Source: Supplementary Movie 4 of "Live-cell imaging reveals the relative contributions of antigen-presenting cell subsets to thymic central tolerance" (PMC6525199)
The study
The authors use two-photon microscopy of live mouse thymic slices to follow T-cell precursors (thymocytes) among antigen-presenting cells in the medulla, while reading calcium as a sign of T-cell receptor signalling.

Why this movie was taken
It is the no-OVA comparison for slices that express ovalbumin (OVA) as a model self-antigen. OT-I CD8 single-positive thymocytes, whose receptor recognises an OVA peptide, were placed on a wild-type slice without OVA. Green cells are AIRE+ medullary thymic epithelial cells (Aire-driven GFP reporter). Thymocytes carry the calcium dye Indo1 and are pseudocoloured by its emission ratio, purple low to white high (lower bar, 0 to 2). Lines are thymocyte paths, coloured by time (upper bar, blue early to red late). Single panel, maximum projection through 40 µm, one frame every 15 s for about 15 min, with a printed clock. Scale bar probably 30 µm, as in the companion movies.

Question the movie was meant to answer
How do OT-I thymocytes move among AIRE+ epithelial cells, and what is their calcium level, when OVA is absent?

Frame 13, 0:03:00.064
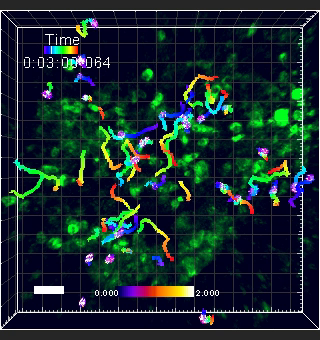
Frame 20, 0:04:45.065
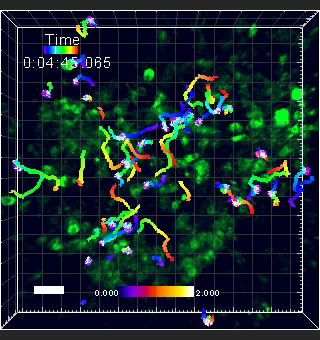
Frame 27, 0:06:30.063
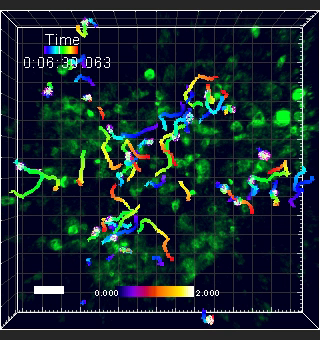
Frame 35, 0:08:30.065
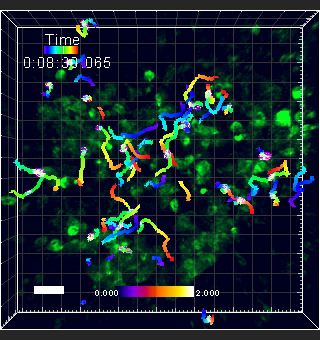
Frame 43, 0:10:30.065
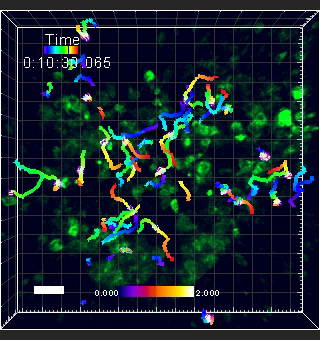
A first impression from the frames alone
A small, bright Aire-GFP+ body travels about 20 µm or more while neighbouring AIRE+ cells only drift. A compact GFP+ body only a few micrometres wide stays almost still until about frame 17. It then shifts steadily toward the far-edge thymocyte group between about frames 19 and 46, and stops. Its total displacement is about 30 µm (if the bar is 30 µm), against about 8 µm for the large bright AIRE+ cell nearby, so bulk drift explains only part of it. The notes treated AIRE+ cells as stationary scaffold. Medullary epithelial cells are not expected to crawl this far in minutes. Possible explanations are a rare motile AIRE-expressing haematopoietic cell (thymic B cells are reported to express Aire), a GFP+ apoptotic fragment carried inside an unlabelled phagocyte, or GFP material taken up by a dendritic cell. The last two would be a live view of antigen transfer from epithelium to another presenting cell.

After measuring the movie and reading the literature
One small green body crawls through thymus tissue
In a thymus slice where the green epithelial cells barely move, one small green body about 5 µm wide travelled about 30 µm in seven minutes, roughly as a slow immune cell would, but the movie cannot show whether it is a cell or debris being carried.

What the body is cannot be tested here: the red thymocyte channel, the depth stack and cell-type or death markers are missing. What follows about movement is seen, in one body; what follows about identity is inference.

The green cells are meant to be landmarks: medullary epithelial cells among which thymocytes wander. One green object does not behave like a landmark. It is compact, about 5 µm across, and for four and a half minutes it sits still beside another green body. From about frame 19 it moves off, passes behind a drawn path and continues until about frame 47, then nearly stops. Net travel in that phase is about 31 µm at about 4.4 µm/min. Surrounding tissue shifted 2-4 µm, leaving 28-30 µm. Its second half alone is the longest of 142 automatic green tracks.

Artefacts were checked. The body fills the intermediate positions, its start site dims and its end site stays dark until it arrives. The weak point is frames 21-23, where the path hides it; the paper's sharper still at 5:30 shows it there. The reader's observation stands.

A small immune cell fits the shape, pauses and speed; OT-I thymocytes average 9.7 µm/min without OVA (Fig. 1f). The reporter is Adig, and Aire-reporter mice have positive thymic B cells. But B-cell Aire is weaker than in epithelium, this body is at display maximum, and it measures smaller than displayed thymocytes (about 6.8 µm). Those points suit carried epithelial debris. Yet phagocytes in slices were mostly stationary, and no carrier is seen. Dye leakage looks less likely from a companion still but cannot be excluded. I give a motile GFP+ cell 40%, cargo 33%, dye or autofluorescence 20%.

It did not repeat: 0 of 3 other AIRE-reporter movies; a Movie 8 body shifted but faded and deformed. The tracker can miss bodies behind paths, so this is a weak negative.

The paper shows the body, unmarked, in Supplementary Fig. 1b and does not mention it in the passages read. The nearest known result is reporter-positive thymic B cells (PMC4510420); epithelial antigen transfer is also known (PMC8803313). What remains is one real, unidentified mover. It cautions that not every green object here is a fixed epithelial cell; it is not evidence of antigen transfer.

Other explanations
1. GFP cargo (apoptotic fragment or phagosome) carried in an unlabelled dendritic cell or macrophage, about 33%. For: very bright, compact, smaller than thymocytes, starts close to another GFP+ body; antigen transfer to DCs is known (PMC8803313). Against: most LysM-GFP phagocytes in slices were stationary (PMC3660248). Neutral: no green halo, since an unlabelled carrier would give none. No carrier is seen.
2. Dyed thymocyte leaking into green, or an autofluorescent cell, about 20%. For: some thymocytes look orange or yellow in Fig. 1d. Against: by eye, red cells missing from the overlay in Fig. 1e leave no strong compact green body, but that is a different movie; the red channel here is absent.
3. A crawling or detached mTEC, about 5%. Against: neighbours moved only 2-4 µm.
4. Drift, z-shift or several bodies in sequence, about 2%. Against: checks.

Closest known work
Nearest: PMC4510420 (opened, passages), Aire-reporter-positive non-mTEC thymic cells are B cells. Same: a non-epithelial reporter-positive thymic cell. Differs: no live movement in the passages read. Left as new: only a single, unidentified reporter-bright body seen moving live. PMC6351566 (opened, passages; abstract): AIRE-positive B cells in mouse thymus by staining; no live motion. PMC8803313 (opened, passages): mTEC-to-DC transfer, mostly endocytosis of apoptotic bodies; no cargo transport seen in the passages read. PMC3660248 (opened, passages): two-photon slices, phagocytes mostly stationary; concerns thymocyte death, not mTEC debris. PMC8591215 (not opened, abstract): review, thymic B cells express Aire.

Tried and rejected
Drift (regional correlation, 2-4 µm). Several bodies in sequence (start and end position signals and the paper's still). Visible carrier envelope (none; does not exclude an unlabelled carrier). Comparable bodies in this movie and Movies 2, 8, 9 (automatic tracker and partial montage): none comparable, but sensitivity is limited because the tracker broke even the known body's track behind a drawn path. Intensity constancy or bleaching: not usable, body saturated while mean field green fell from 23.6 to 12.4. A phase-correlation attempt crashed and was replaced.

